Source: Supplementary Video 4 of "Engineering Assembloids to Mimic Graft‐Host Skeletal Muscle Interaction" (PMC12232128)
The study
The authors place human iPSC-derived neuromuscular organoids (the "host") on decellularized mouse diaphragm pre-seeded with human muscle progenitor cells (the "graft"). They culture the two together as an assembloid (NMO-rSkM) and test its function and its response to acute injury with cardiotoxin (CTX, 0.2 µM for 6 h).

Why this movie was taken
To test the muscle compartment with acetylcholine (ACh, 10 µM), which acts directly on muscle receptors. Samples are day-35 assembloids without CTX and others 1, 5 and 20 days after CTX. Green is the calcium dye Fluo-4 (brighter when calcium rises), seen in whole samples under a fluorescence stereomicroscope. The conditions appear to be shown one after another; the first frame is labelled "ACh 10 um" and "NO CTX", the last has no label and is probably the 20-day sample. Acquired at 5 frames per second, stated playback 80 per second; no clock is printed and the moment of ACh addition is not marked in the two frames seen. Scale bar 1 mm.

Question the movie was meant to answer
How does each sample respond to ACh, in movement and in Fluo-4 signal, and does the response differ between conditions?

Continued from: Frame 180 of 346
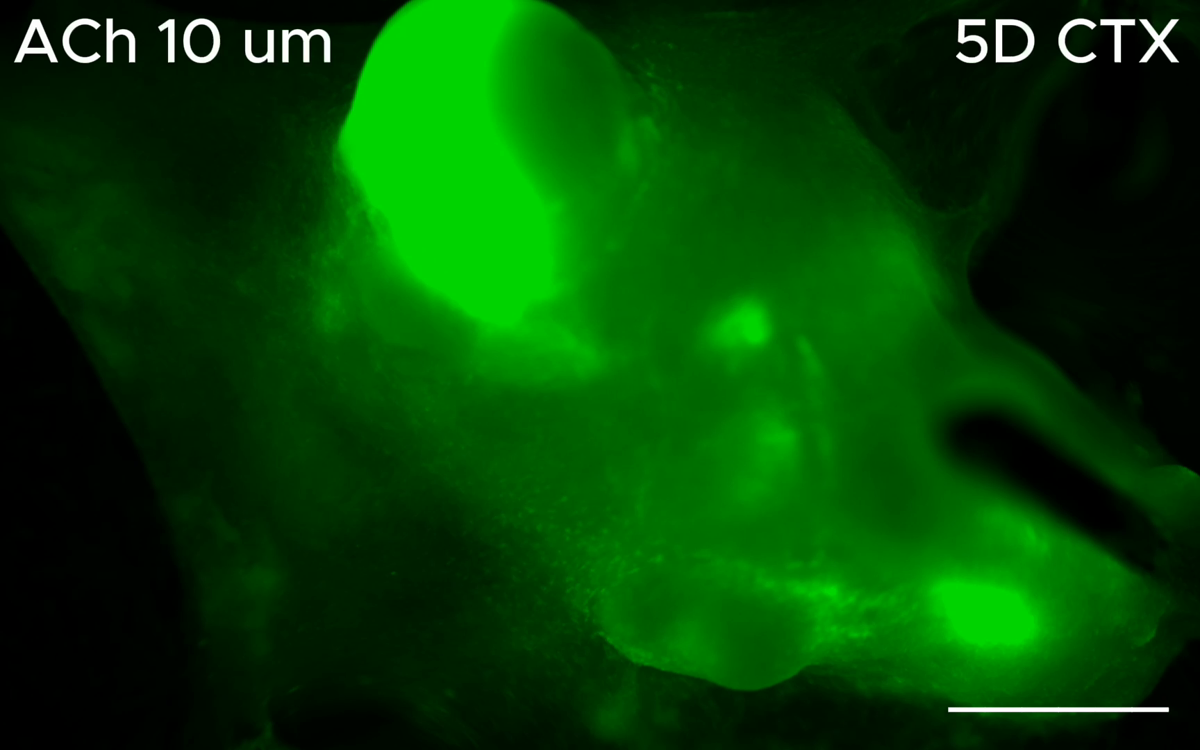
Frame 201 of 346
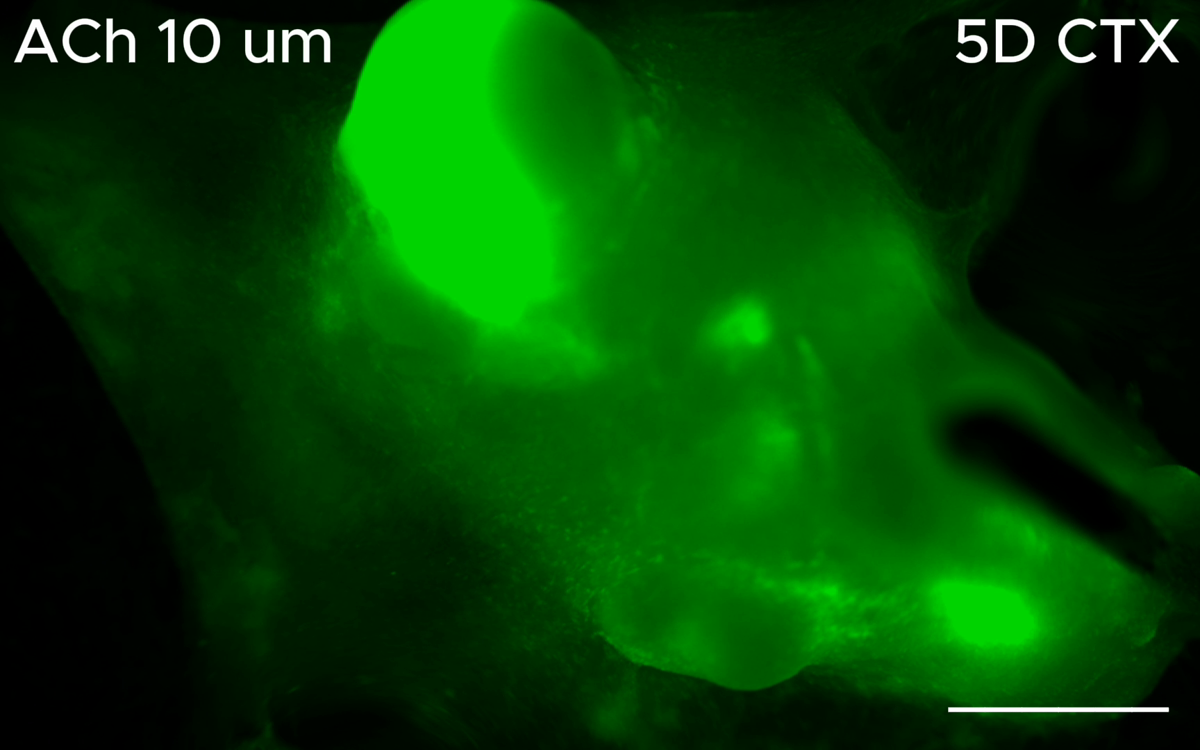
The assembloid five days after cardiotoxin stays quiet for about 4 s if no recorded frames were skipped. The organoid-like masses and the folded sheet hold their outlines, and Fluo-4 neither rises nor spreads through the unsaturated tissue; faint differences in the dim sheet are no larger than frame-to-frame flicker.

The bright specks near the lower lobe are informative because they may be single cells or small clusters, and none visibly flashes or fades. In cultured muscle generally, young myotubes can show spontaneous calcium transients, each cell at its own time, and the specks show none here. They may be progenitors that have not yet fused, or fibres simply at rest, and transients much shorter than the 0.2 s sampling could be missed.

As in the uninjured sample, a quiet start may only mean that ACh has not yet reached the tissue, so it is too early to call this a failed response.

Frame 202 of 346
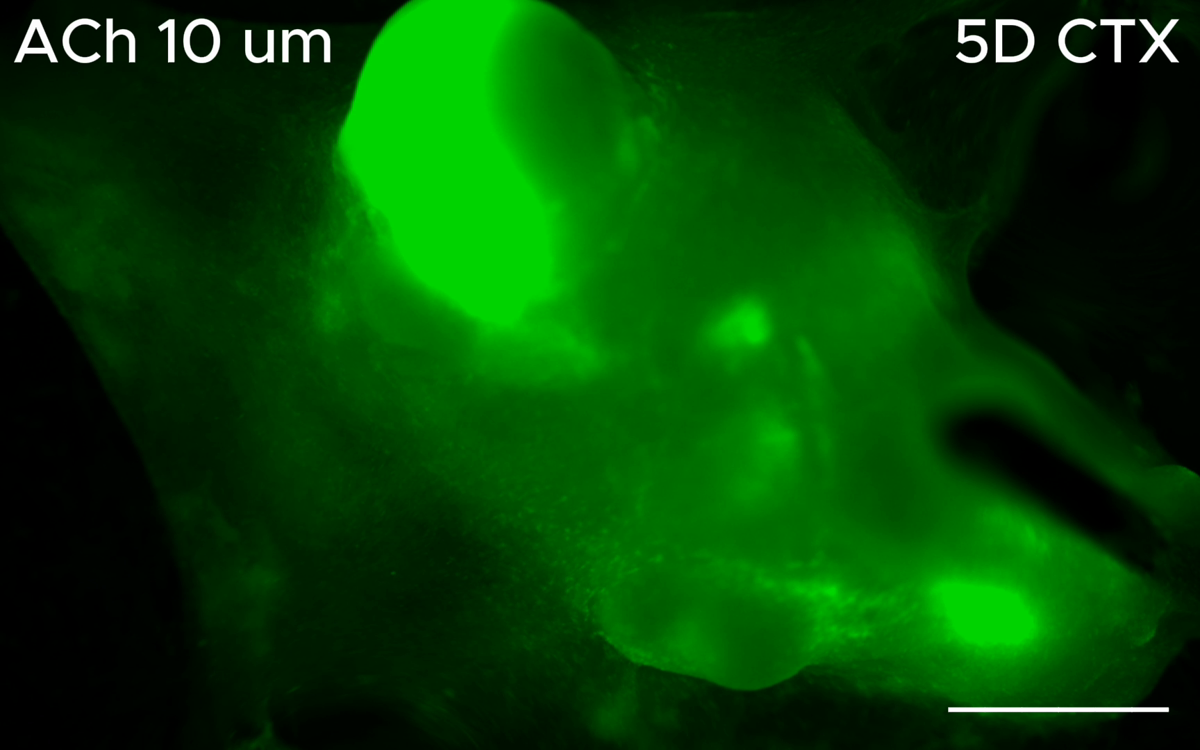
Cells in the thin left side of the five-day sheet probably raise their calcium as ACh arrives. Within one recorded interval (0.2 s, or longer if frames were skipped), Fluo-4 jumps by about 5-6% across this part of the sheet, over roughly 2 mm, while the sheet between the organoid-like masses dims by about 1.5%. In young fibres, receptors spread over the surface could start such a widespread rise at once.

The fine specks and outer edge there also come into sharper focus, so the thin part has probably shifted in depth as well, as a push from added solution could do. Refocusing sharpens single cells but mostly redistributes their light, so it explains a rise averaged over such a wide area less well; the small dimming elsewhere may be the optical effect of adding fluid.

Contraction is not evident. The masses and the rest of the tissue shift together by only 1-3 µm, and specks keep nearly the same spacing. A rise that builds and then decays would favour calcium; a step that is merely held would favour displacement.

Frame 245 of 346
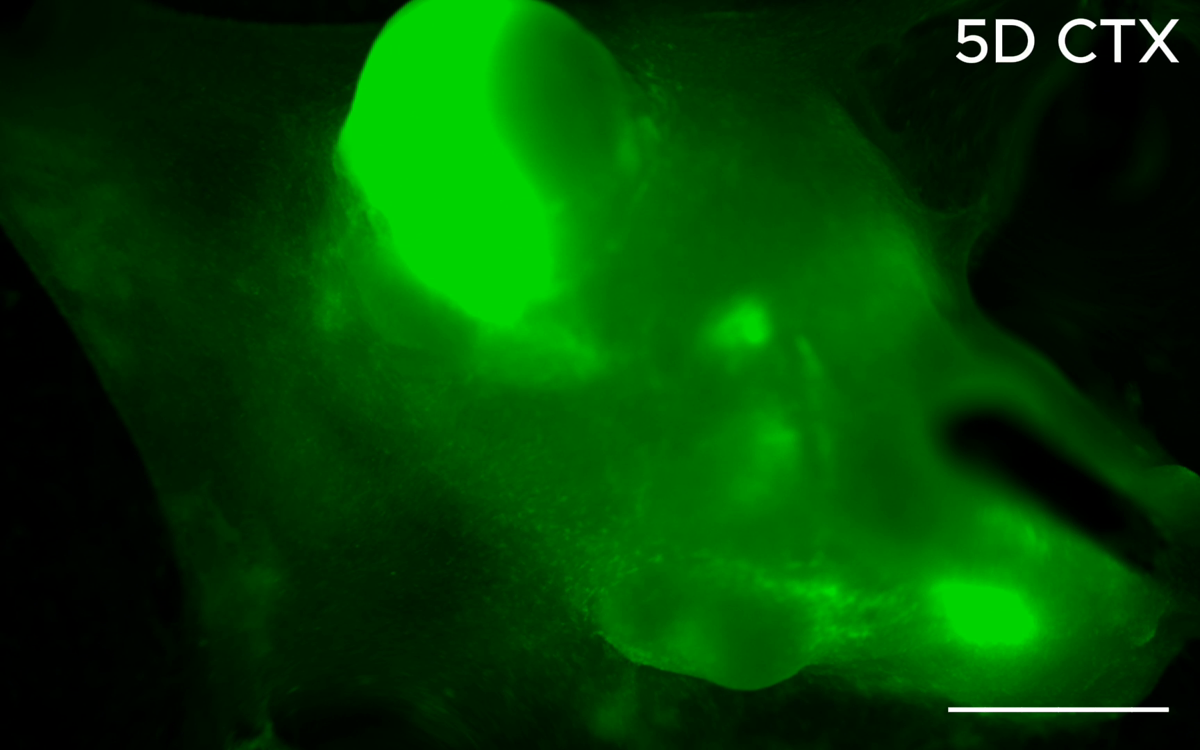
Calcium in the left side of the five-day sheet probably keeps rising and then starts to recover. Fluo-4 there builds to about 10% above rest some 2 s after the first jump (longer if frames were skipped), in many cell-sized spots and streaks, then falls to about 6% by the end of this interval. By the test set earlier, that rise and decay favours a calcium response over a pure step. The same part of the sheet stays sharper than before, easing only partly, so refocusing could still contribute.

Contraction remains slight. Parts of the sheet near the largest mass are drawn by up to about 9 µm, and mean shortening stays under 0.1%, roughly a tenth of that in the uninjured sample. A calcium response with little pull would suit regenerating cells that have receptors before organized myofibrils; fetal-type receptors also open about three times longer than adult ones (PMC7506097). Myoblasts, neurons or other cells with ACh receptors could give the same picture.

The specks near the lower lobe stay steady, so the response is regional: either those cells cannot answer ACh, or it reaches them poorly.

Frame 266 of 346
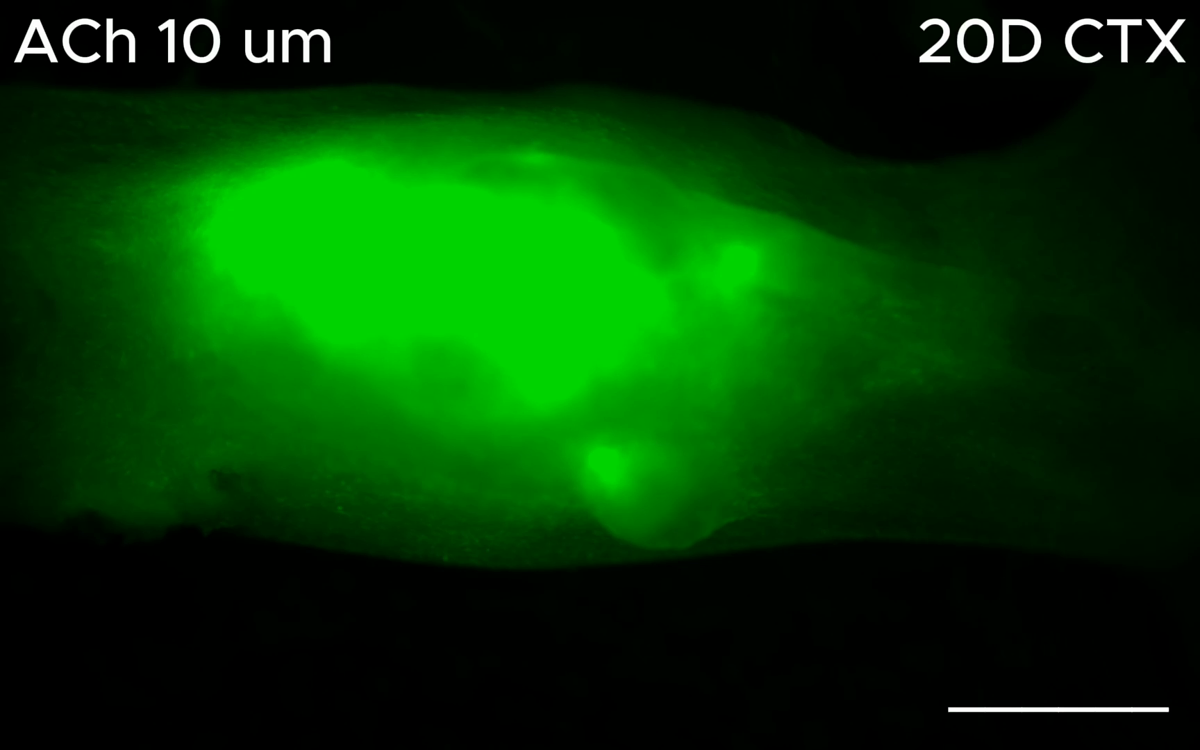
The movie now turns to another assembloid, labelled 20 days after cardiotoxin, so nothing that differs from the five-day sample is a response to ACh. In mouse muscle by this stage, new fibres have largely replaced the lost ones, rebuilt their calcium stores and gathered ACh receptors beneath nerve endings. Human cells in culture may lag behind.

One elongated organoid-like mass, about 2 mm long, sits on a strip of sheet that carries Fluo-4 signal along much of its length. That fits living, dye-retaining cells, although glow from the saturated mass inflates its surroundings. Faint streaks near the upper margin run along the strip; they could be aligned cells or young fibres, or simply the grain of the diaphragm matrix.

If working fibres have returned, ACh should shorten the tissue, perhaps along those streaks, and raise Fluo-4 in the unsaturated sheet. Convergence that builds and relaxes, as in the uninjured sample, would point to muscle; a single step held in place would point to displacement.

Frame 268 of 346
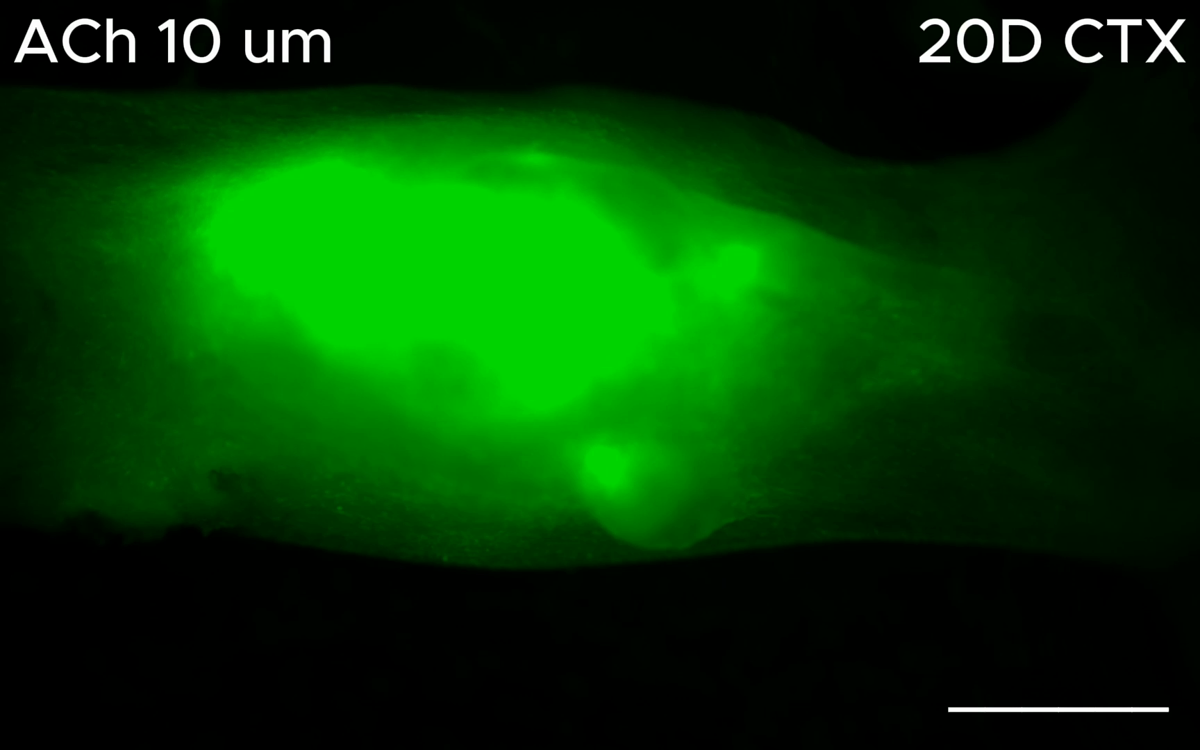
Cells in the 20-day assembloid probably begin to raise their calcium. The sample is unchanged for one recorded interval, then within the next (0.2 s, or longer if frames were skipped) Fluo-4 brightens by about 4-7% in the bridge between the organoid-like mass and the small body at its right end, in the lower lobe, along the mass's lower border and in the right-hand sheet. The left flank does not brighten, so the response starts on one side of the mass.

The speed would suit ACh-triggered depolarization and calcium release in rebuilt fibres, but neurons with ACh receptors could do the same. The saturated mass hides whatever its own cells are doing.

Shortening is not yet evident. The tissue shifts mostly as one piece, by about 2-5 µm and more on the right, as a push from added fluid would do, and a change of depth could add to the brightening. Further growth followed by decay would favour calcium, and convergence of the two ends on the mass would identify muscle.

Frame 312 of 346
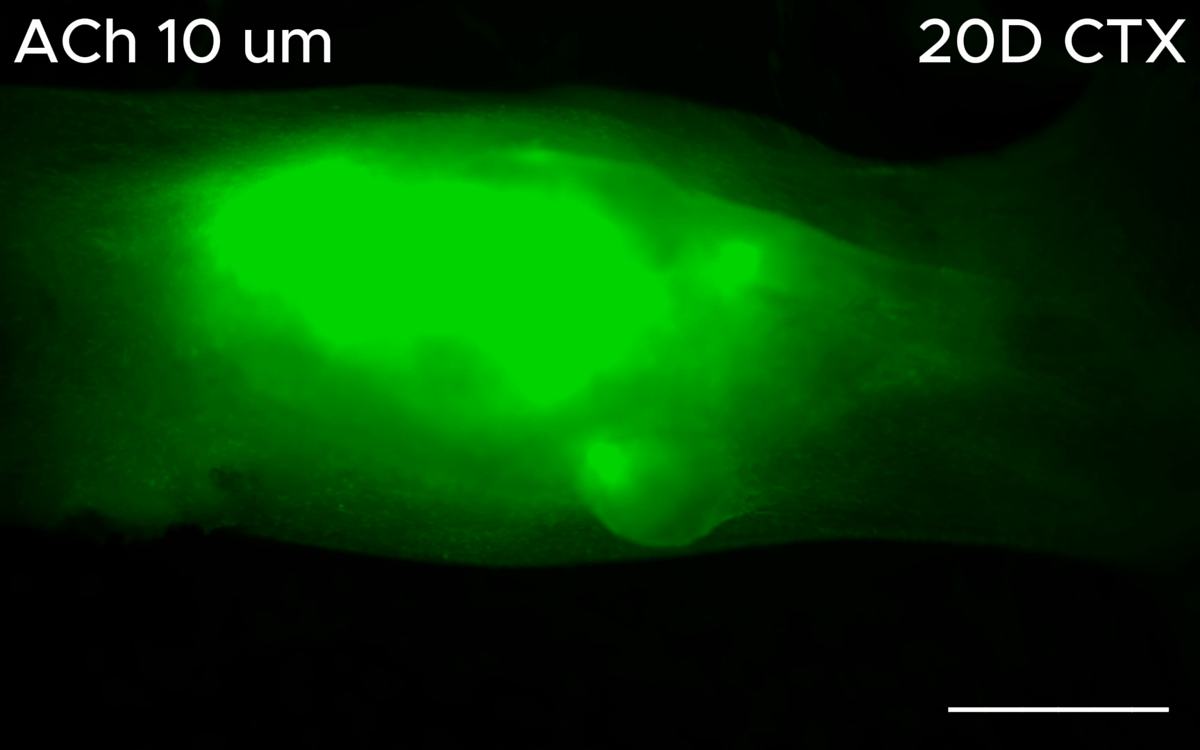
Muscle in the 20-day assembloid contracts and has begun to relax. Both ends of the strip and the lower lobe draw toward the organoid-like mass: mean shortening along the strip builds to about 0.5% some 4-5 s after the first brightening (longer if frames were skipped), the lobe moves about 15 µm and the most mobile tissue more than 20 µm. By the end of the interval about a quarter of the lengthwise shortening and of the lobe's travel has been given back. Fluid could shift the tissue once, but would not easily make it converge for seconds and then return.

Calcium runs ahead of this movement. Fluo-4 keeps rising for about 2-3 s, to some 6-7% in the bridge and right-hand sheet and most strongly in the lower lobe, where movement and sharpening add to the gain, and then falls to about 2% in the bridge and sheet. In muscle generally, receptor desensitization and sarcoplasmic reticulum pumps would end the rise, with force outlasting it.

A calcium rise followed by convergent shortening points to working muscle, though not to whether it belongs to graft or host. The left flank dims slightly instead, perhaps because tissue there is drawn away or tilts.

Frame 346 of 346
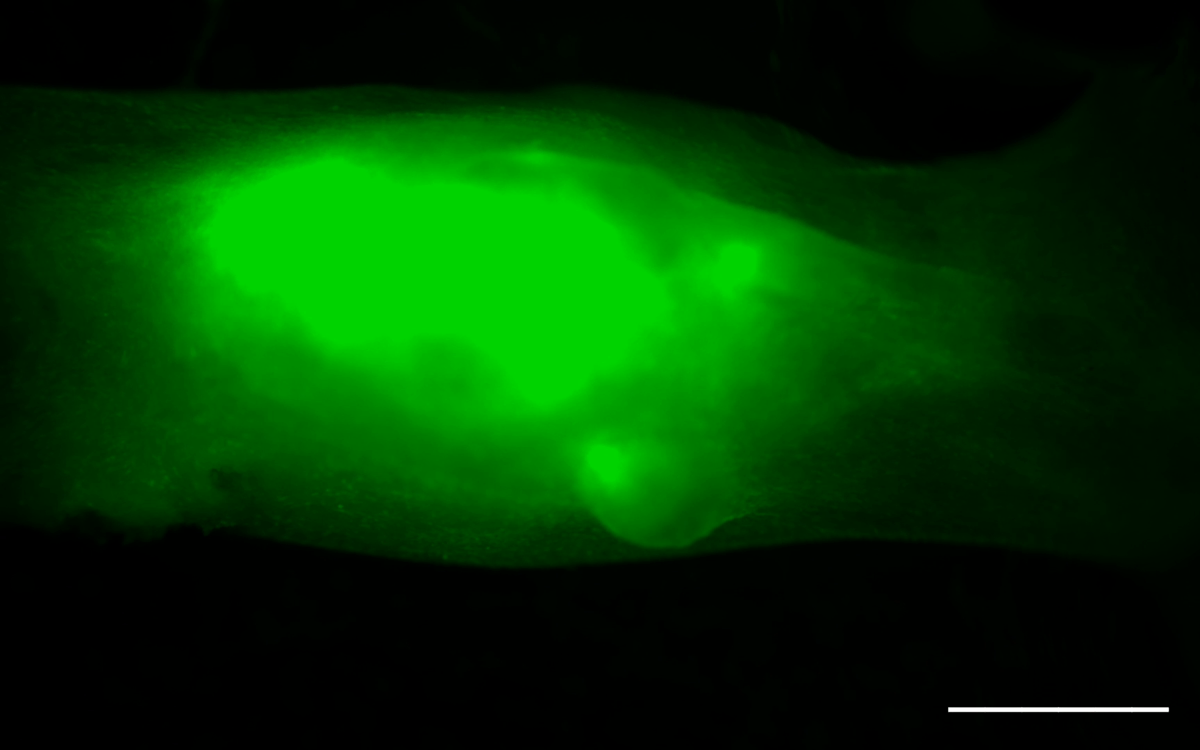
The 20-day muscle goes on relaxing as its calcium settles. Over this last 6.8 s or so (longer if frames were skipped), shortening along the strip eases from about 0.36% to 0.24%, half its peak, and the lower lobe drifts back to about 6 µm from where it started. Fluo-4 in the bridge and right-hand sheet falls from about 2% to about 1% above rest, more slowly than before, so most of the transient is over. Shortening across the strip hardly eases, which may reflect passive matrix or a lasting displacement.

Across the movie, the uninjured and 20-day assembloids both raise Fluo-4 and shorten by about 0.5-0.6% before partly relaxing. The one-day sample does neither, and the five-day sample shows a regional Fluo-4 rise with shortening under 0.1%. That order fits muscle losing its response to cardiotoxin, then regaining calcium signalling before strong contraction. One sample per condition, different tissue shapes, saturated masses and unmarked ACh addition leave the recovery suggested, not proven.

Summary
In these assembloids, added ACh should open muscle nicotinic receptors, depolarize fibres and release stored calcium, so that they shorten without a signal from the nerve. Cardiotoxin should remove this response by rupturing fibres, and progenitors should restore it. Four samples appear in turn, separated by black gaps. Times below are within each clip at 5 frames per second; they are lower bounds, because playback at 80 per second probably means recorded frames were dropped.

The uninjured assembloid rests, then at about 2.6 s its upper sheet brightens by 7-8% and both sides of the sheet draw toward the masses. Shortening peaks near 0.6% about 2.6 s later; Fluo-4 then returns nearly to rest and about half of the shortening is released. The one-day sample is only nudged, at about 5 s, without calcium rise or shortening. The five-day sample brightens in its thin left sheet from about 4.4 s, reaching 10% and falling to 6%, with under 0.1% shortening. The 20-day sample brightens from about 0.4 s, peaks 2-3 s later, shortens by about 0.5% at 4-5 s, and relaxes by half along its length.

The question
The movie gives a fairly clear comparison of these four samples. ACh is followed by a calcium rise and a contraction without injury (frames 13-75), by neither at one day (94-161), by a regional Fluo-4 rise with almost no contraction at five days (201-245), and by both again at 20 days (267-346). Convergence of the tissue followed by relaxation is hard to attribute to added fluid. In Supplementary Video 5, what appear to be the same assembloids given glutamate show small steps of movement without such a cycle. Direct stimulation of muscle therefore works before injury, fails at one day and has returned by 20 days in these examples. Recovery is not proven: there is one sample per condition, addition of ACh is unmarked, the masses are saturated, and refocusing contributes to the five-day brightening and perhaps to the others.

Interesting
First, calcium falls before the tissue relaxes. In the uninjured sample the upper sheet has lost over four fifths of its Fluo-4 rise when some 60% of peak shortening remains (frame 58). Slow crossbridge release in immature fibres, or a matrix that creeps back passively, could explain it. Confidence in the lag is moderate, since dye and movement come from partly different regions. Force recording with GCaMP in muscle, and relaxation after blebbistatin, would separate these.

Second, the five-day sheet may sense ACh before it can contract: Fluo-4 rises over some 2 mm without real shortening. In the glutamate movie the same regions only dim. Regenerating cells with receptors but few myofibrils would fit; non-muscle cells or a depth change would too. Confidence is low to moderate. Muscle-specific GCaMP, tubocurarine, a vehicle control and embryonic myosin staining would test it.

Third, the 20-day Fluo-4 rise is lopsided: strong in the bridge, lower lobe and right-hand sheet, and absent at the left flank, which dims slightly. Muscle may have regrown unevenly, or ACh and fluid may have arrived from one side. The asymmetry is clear, its cause a guess. Labelled graft cells, with ACh applied from each side in turn, would decide.

